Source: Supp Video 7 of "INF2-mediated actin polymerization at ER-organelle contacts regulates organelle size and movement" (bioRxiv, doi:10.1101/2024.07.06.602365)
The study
The authors use live Airyscan confocal imaging of U2OS cells (a human cell line) to test what actin polymerization, and the ER-anchored actin-assembly protein INF2, do to endosomes, lysosomes and mitochondria. They change INF2 genetically or treat cells with Latrunculin B, a drug that causes loss of filamentous actin.

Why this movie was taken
It is the drug test in wild-type cells. Left column (labelled Control): vehicle (ethanol). Right column: 200 nM Latrunculin B. Treatment lasted 60-90 min before filming began, so drug addition is not seen. Rows: top, endosomes (Rab5-mCherry); middle, lysosomes (LAMP1-mCherry); bottom, mitochondria (MitoTracker Deep Red dye). Each panel shows only the organelle channel in greyscale; actin is not shown. The printed clock runs from 0 to about 148 s over 60 frames, about 2.5 s per frame; the paper describes 5 min of imaging. Scale bar 10 µm.

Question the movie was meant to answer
Does general inhibition of actin polymerization alter the movement of endosomes, lysosomes and mitochondria, and if so, how?

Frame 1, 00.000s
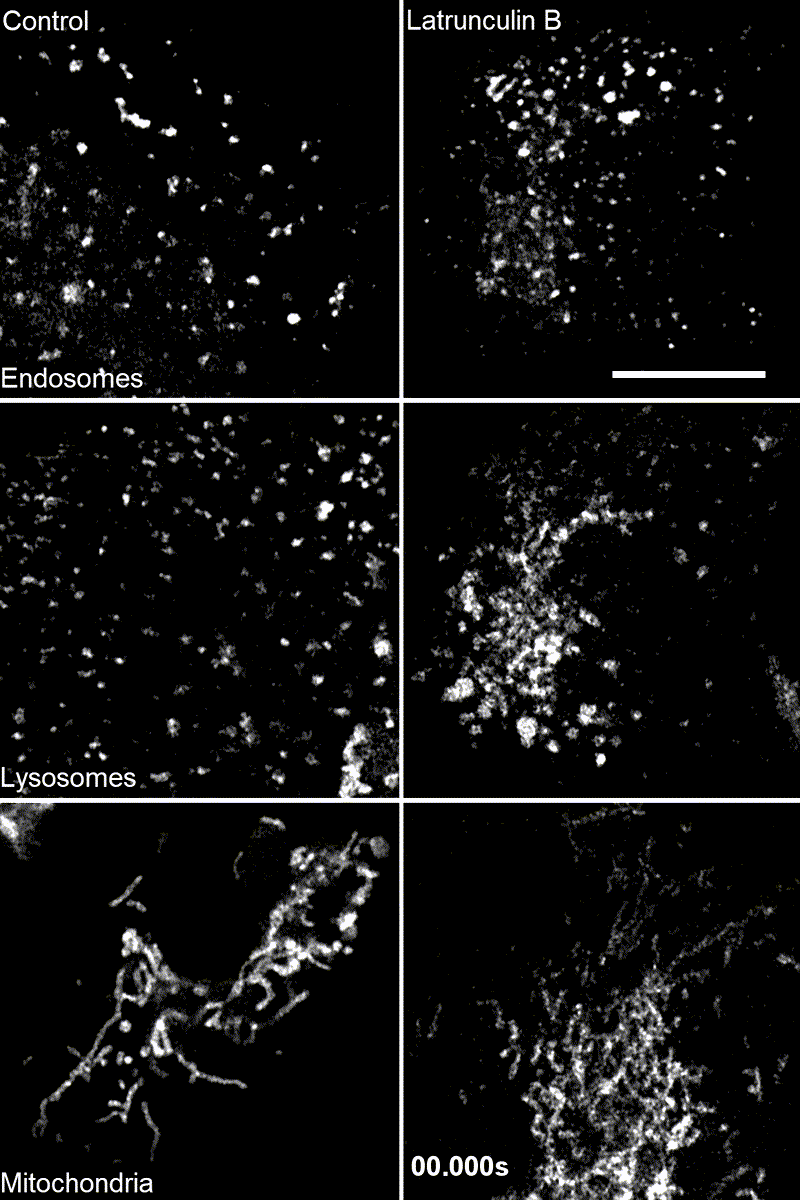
U2OS cells move their organelles mainly along microtubules, using kinesin and dynein, while actin filaments can act as tethers, barriers, short-range tracks for myosins, or a source of pushing force. Rab5-mCherry marks early endosomes, which receive and sort internalized cargo; LAMP1-mCherry marks lysosomes and late endosomes; MitoTracker labels mitochondria. Latrunculin B binds actin monomers, so filaments that turn over are not replaced. Because motors and microtubules are not its direct targets, the experiment asks whether actin normally helps or restrains this traffic.

The treated cells have already had 60-90 min of drug, so this frame shows an established state, and a still cannot report motility. Rab5 endosomes are scattered puncta in both conditions. Control lysosomes are dispersed through the cytoplasm with one dense group, whereas treated lysosomes crowd into a central mass with a chain extending from it and some large, clumped bodies at its margin. Losing actin may have let dynein-driven inward transport dominate, or cell retraction may have drawn them together, but each panel is a different cell and field. Control mitochondria are distinct tubules plus rounded bodies; the treated cell has a dense network with thin strands reaching outward, a difference that could simply reflect cell-to-cell variation.

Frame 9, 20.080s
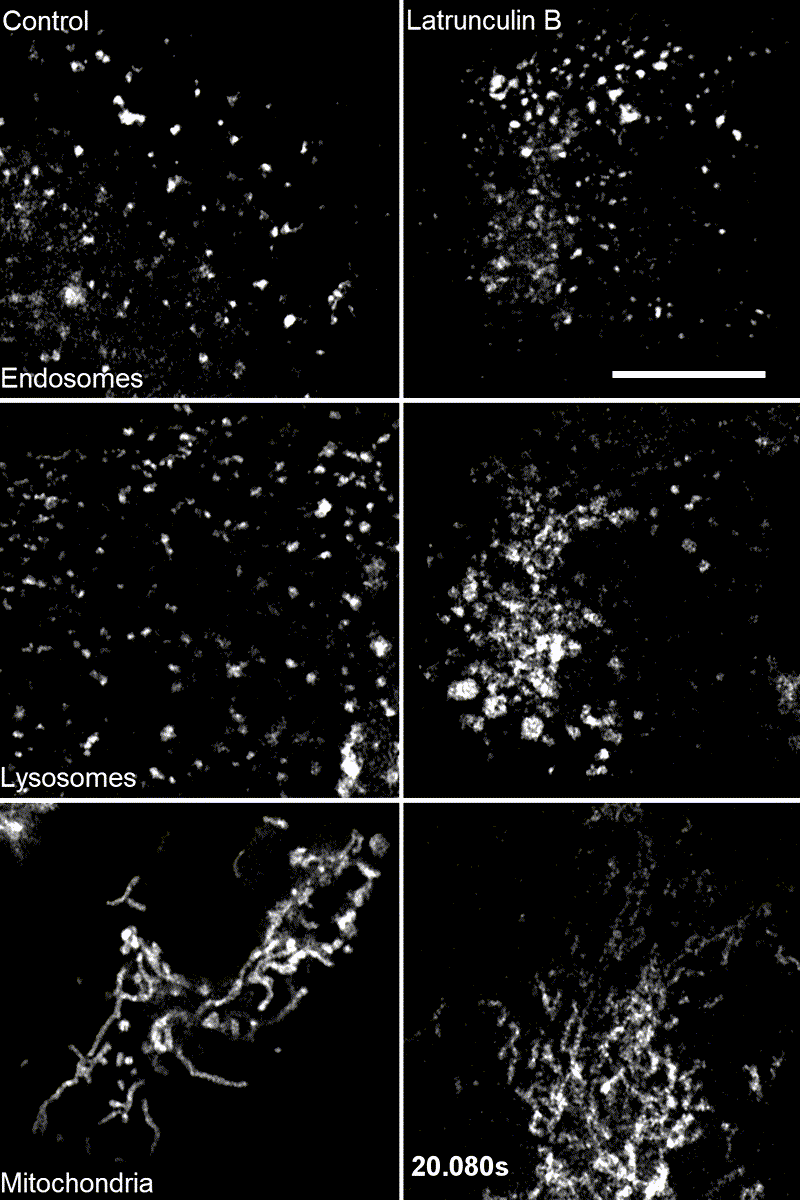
Endosomes in the drug-treated cell are still being transported. One peripheral Rab5 endosome runs about 2 µm in roughly 5 s, as fast as microtubule motors carry cargo, and several bright ones in the upper group change neighbours. Most large control endosomes stay within about a micrometre of where they began, while one elongated chain draws together. Microtubule motors are probably still working, and losing actin may have removed tethers or obstacles, but one cell per condition cannot establish that.

Lysosomes behave differently by size and place. Small control lysosomes shift while the large bodies and dense group stay put. The treated mass keeps its overall form, with local shuffling and its largest marginal bodies nearly fixed, so crowding does not mean ongoing inward collapse.

Control mitochondria largely hold their layout, apart from a short one that comes to lie end-on against a longer neighbour, making a three-armed shape; contact or fusion would look alike here. Treated mitochondria reshuffle within their network and outer strands bend, although dim, noisy signal prevents tracing individual tubules or calling fission or fusion.

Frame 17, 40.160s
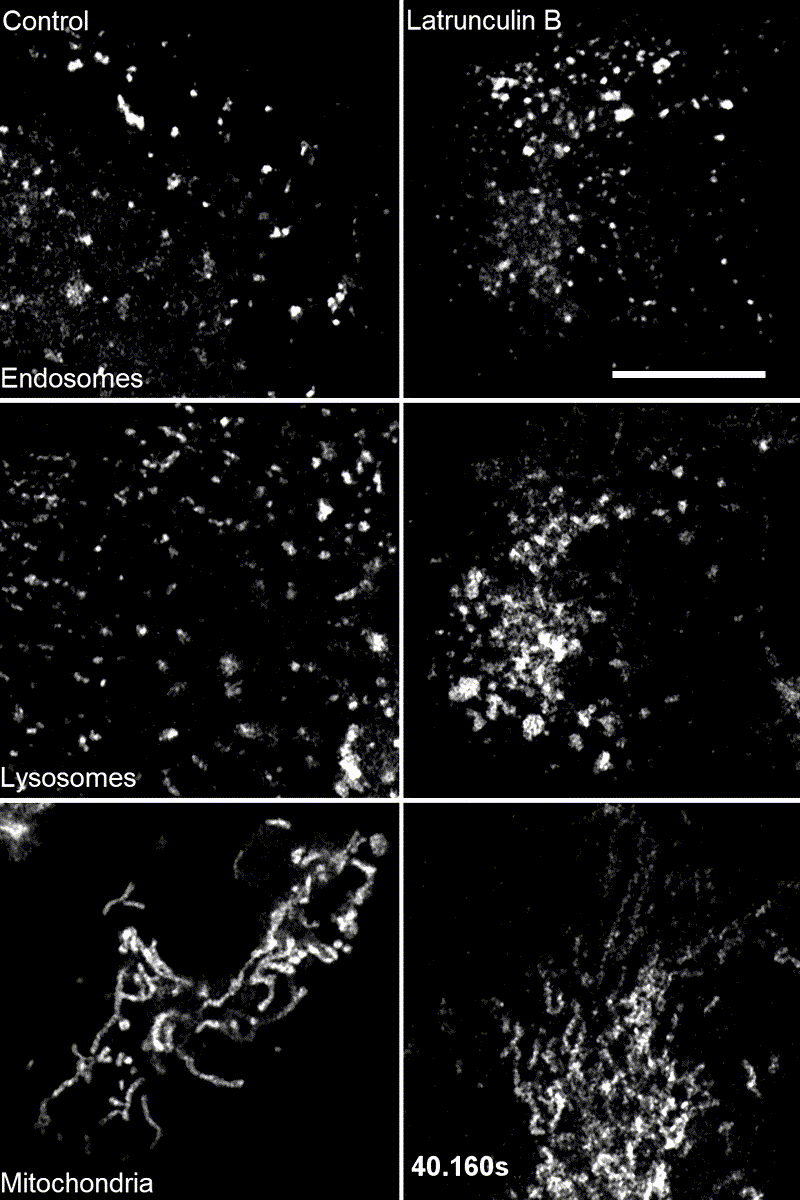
Early endosomes in the drug-treated cell keep exchanging neighbours, so filming continues to show active traffic after prolonged Latrunculin exposure. A bright Rab5 cluster in the upper group loosens while other bright puncta gather nearby. Control endosomes also move, but the larger ones mostly stay local, including the elongated chain, which bends without travelling far. This fits fewer actin restraints on motor-driven movement, although passive jostling in a softer cytoplasm could contribute.

Treated lysosomes rearrange within their crowded mass: a few draw together along one edge and the link to the upper chain thins, while the largest bodies barely move, perhaps because size or crowding hinders them. In the control, one compact lysosome becomes rod-like, either by tubulating or because two lysosomes lie end to end.

Control mitochondria flex slightly but keep their layout. Treated outer mitochondrial strands shift and straighten, probably along microtubules, with no clear fission or fusion.

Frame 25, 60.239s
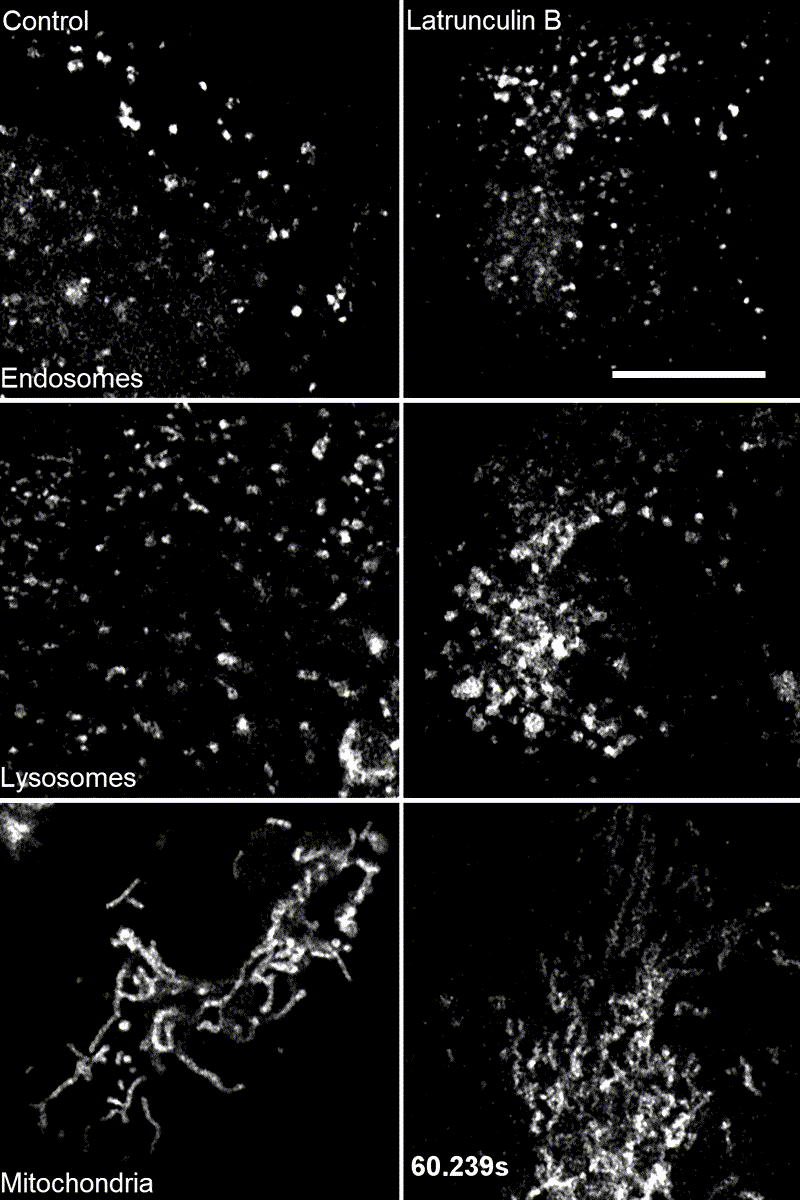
Motors and membrane dynamics remain active in both cells, so the difference looks like one of degree. In the drug-treated cell, Rab5 endosomes of the upper group again exchange neighbours, while most bright control endosomes hold their places. The elongated control chain contracts into a compact body, either by drawing its members together or by retracting a tubule.

Treated lysosomes in the upper chain close up into a more continuous curved band, its link to the main mass no longer thinning. They may be following a boundary, possibly the nuclear edge, which is unlabelled. Small lysosomes at the mass's lower margin spread into a looser arc, while the two largest bodies stay put, so losing actin does not free every lysosome equally. The dense control group also reorganizes, its members lining a curved edge.

One control mitochondrion extends a thin tip about 2 µm, probably pulled by a kinesin or a growing microtubule, so mitochondria with intact actin are not immobile. Treated outer strands keep bending.

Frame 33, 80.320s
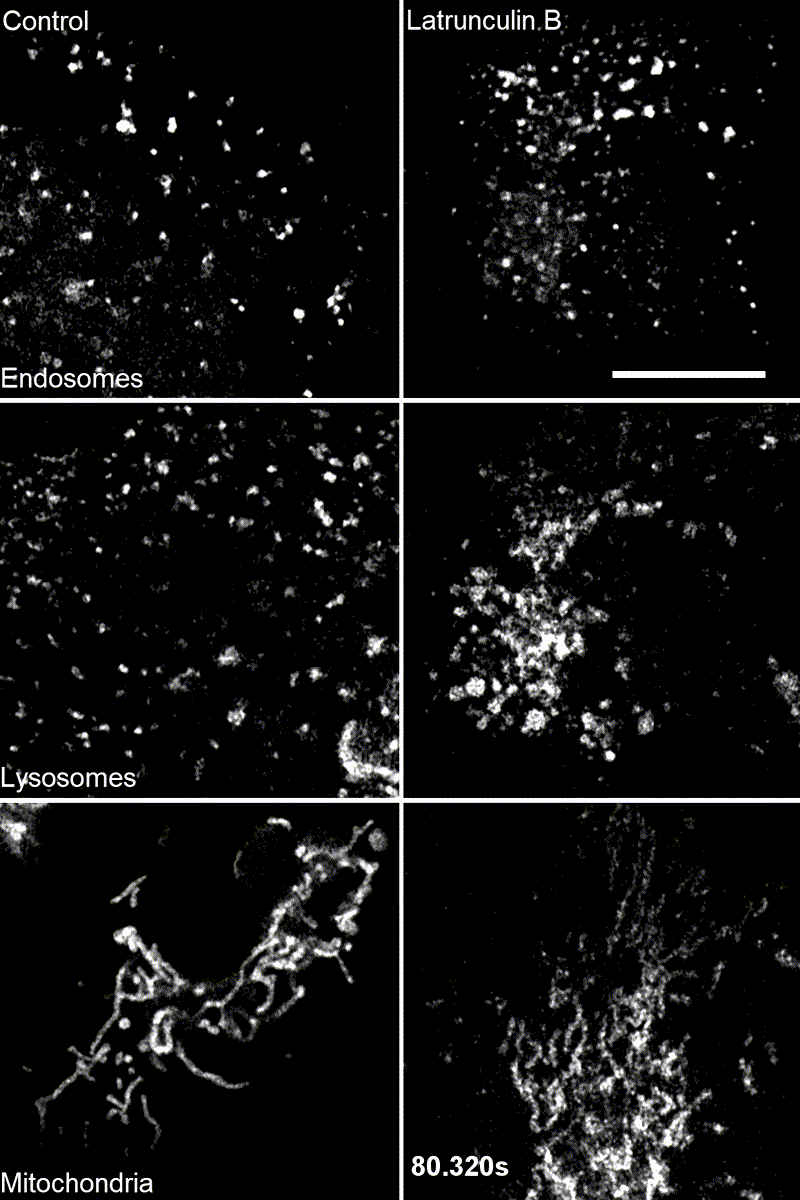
Lysosomes in the treated cell keep reorganizing at the edges of their crowded mass. At its lower margin, members of the loose arc gather into a clump while another body separates outward, and the outer puncta of the upper chain line up into a longer, continuous band. The two largest bodies change place little relative to their neighbours, but the mass as a whole has crept about half a micrometre since filming began. Free margins probably give motors and membrane contacts room to act, whereas bulk or crowding holds the rest, even with actin assembly inhibited.

Treated Rab5 endosomes shift again: several in the upper group form a short row, and a bright peripheral one moves closer to its neighbour. Some small peripheral endosomes hardly move, so the drug has not released every endosome equally. Most large control endosomes stay local.

The short arm of the three-armed control mitochondrion parts from the longer one by about 70 s and swings alongside it, so their junction was probably a contact, not a fusion. The rest of that network keeps its layout. Treated outer strands fan out slightly, consistent with pulling along microtubules or a softer cytoplasm; their dim signal cannot separate these.

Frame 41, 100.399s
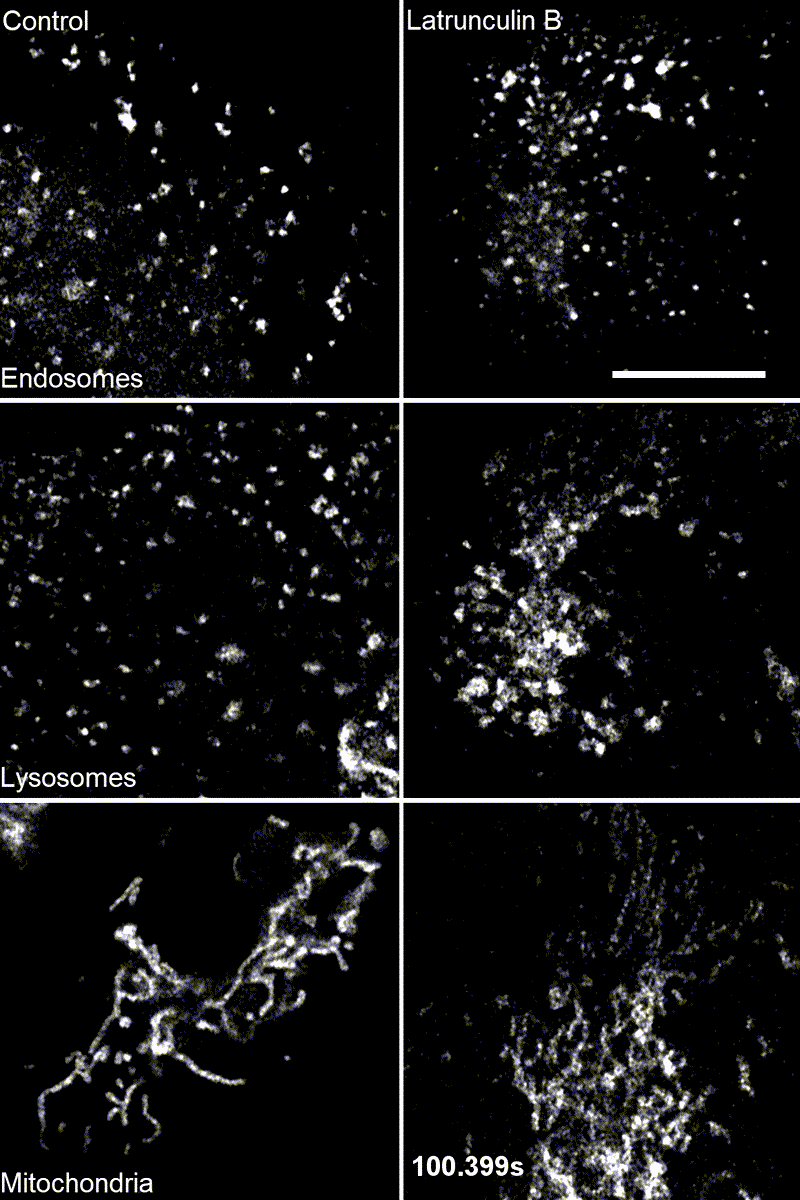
Large endosomes can still be driven far with actin intact. One of the largest control Rab5 bodies runs about 3 µm within 10 s, at up to about 0.7 µm/s, toward the region of diffuse Rab5 signal that is probably the cell interior, and then stops. Dynein on a microtubule is the likeliest cause. In the treated cell, the short row of Rab5 endosomes draws into one bright body at about 85-90 s, with an area close to the sum of its members, by clustering or fusion. The peripheral pair disperses.

Treated lysosomes loosen at the upper-left margin of the mass. Around 95 s a straight row 3-4 µm long briefly links the mass to a lysosome cluster there and breaks within seconds, as if lysosomes shared a microtubule or one sent out a tubule. The upper chain breaks into separate segments, so its earlier band was temporary. The two largest bodies move little relative to the mass, which has itself shifted nearly 0.8 µm.

Control mitochondria remodel locally. A loop near the network's centre thickens at its base and narrows without closing, the thin tip extended earlier withdraws partway, and a long thin mitochondrion bends its end into a hook. Motor pulling or elastic recoil could cause these changes. Treated outer strands persist with slight bending.

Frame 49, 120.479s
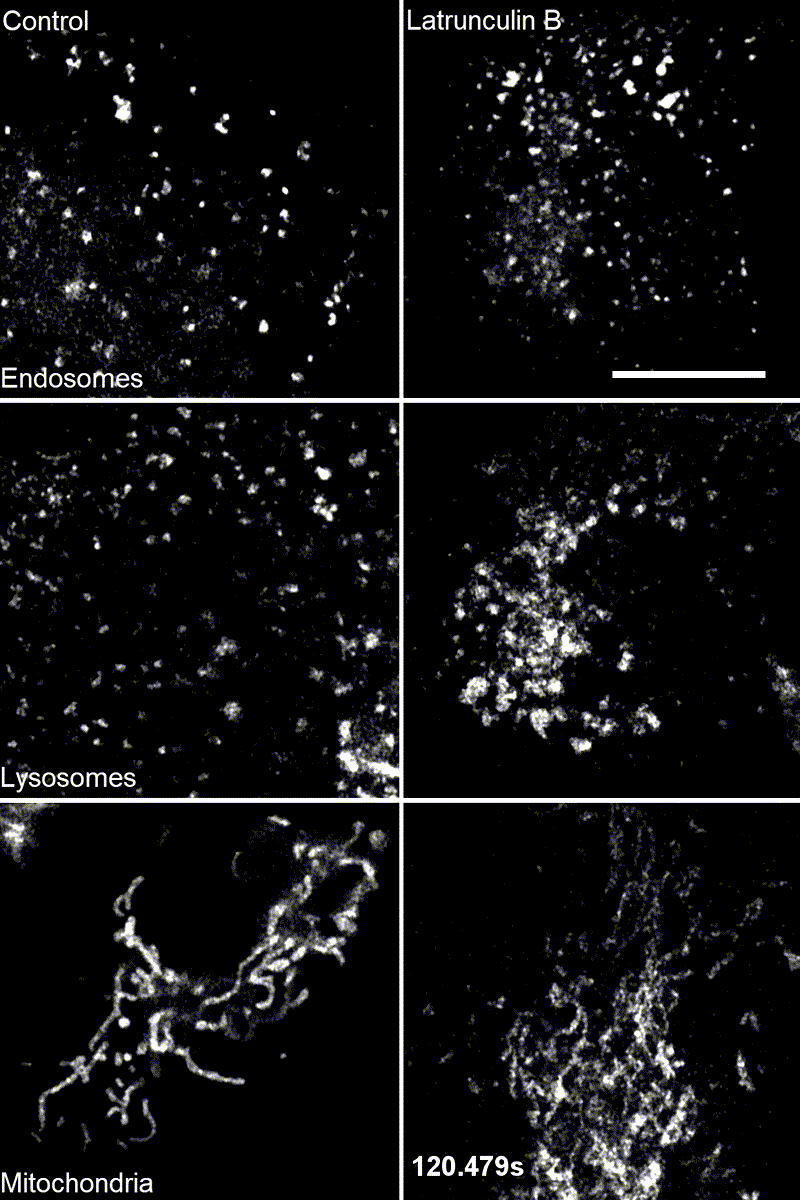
Control mitochondria make brief contacts as they move, so intact actin permits local meeting and parting. The small mitochondrial pair opens into a fork again while the tip of the neighbouring network extends toward it. The two touch at about 115 s, and a gap is back by 120 s, so this looks like passing contact, not fusion. The loop near the network's centre keeps its open middle. Other tubules look more segmented, but without following each end I cannot call fission.

In the treated cell, the Rab5 body assembled from the short row travels about 1.3 µm as a unit and keeps its size, while its bright neighbours move less. Its members are therefore firmly docked or fused, and motor pulling is a likely cause of the move.

The treated upper lysosome chain disperses further into spaced puncta, suggesting that its members are only loosely held together. The largest marginal bodies keep their places within the mass. The control dense group's curved edge also breaks into separate masses, so regrouping is not unique to actin loss. One treated outer mitochondrial strand appears more continuous and bent, though the signal is dim.

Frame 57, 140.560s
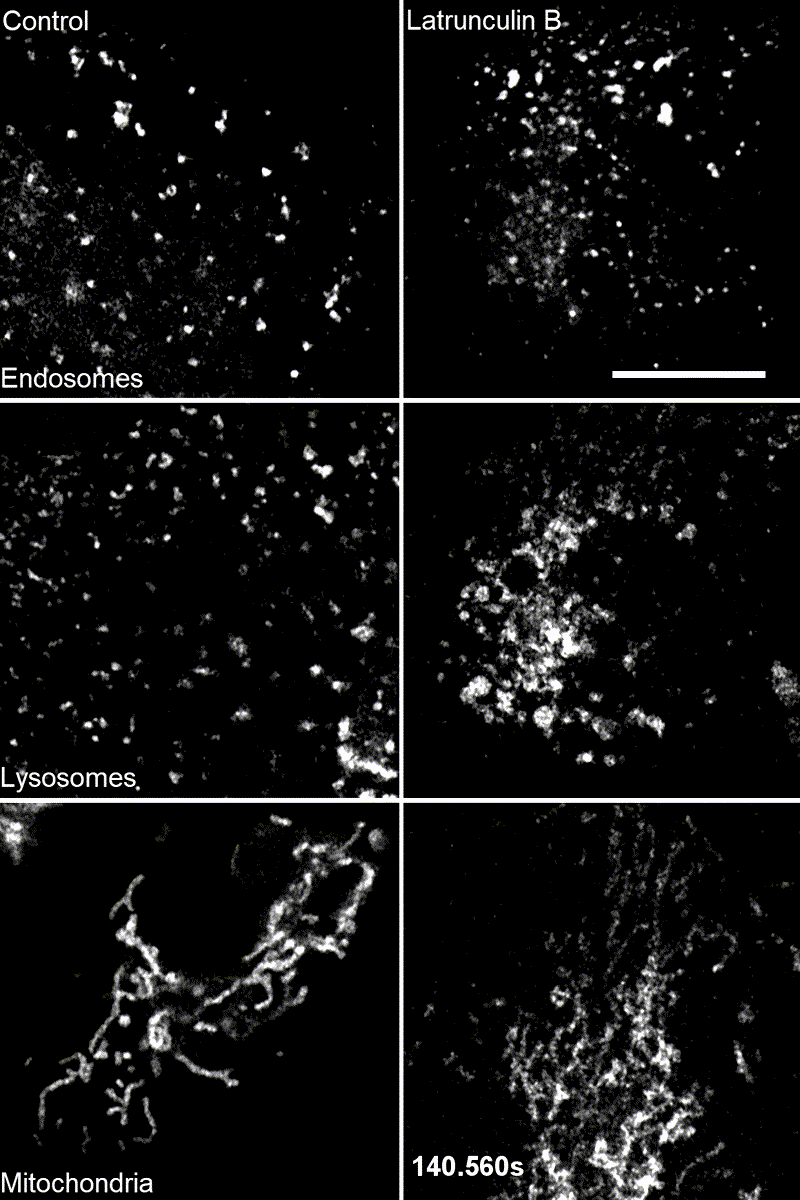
Treated lysosomes are loosely associated and can separate within seconds without actin assembly. At the lower margin of the crowded mass, a bright and a dimmer LAMP1 body that had been pressed together part at about 125 s, first still joined by a faint strand, and sit slightly farther out and apart up to 140 s. Since the two differ in brightness and were distinguishable before, parting of neighbours is likelier than fission. Other members come to line an open space on the mass's outer side, while the two largest bodies keep their places within it.

In the treated cell, the large merged Rab5 endosome of the upper group moves about a micrometre and stays whole, and a brighter body appears farther out, perhaps by clustering of smaller ones. Large control endosomes again mostly stay local.

Inside the control mitochondrial loop a short inner arm curls and nearly fills the open middle, most likely by bending or by a tilt through the focal plane. Treated outer strands spread into nearly parallel lines and two pieces meet to make a hook, probably following microtubules. Overall, transport continues without actin assembly, while one cell per condition leaves any difference in endosome positioning tentative.

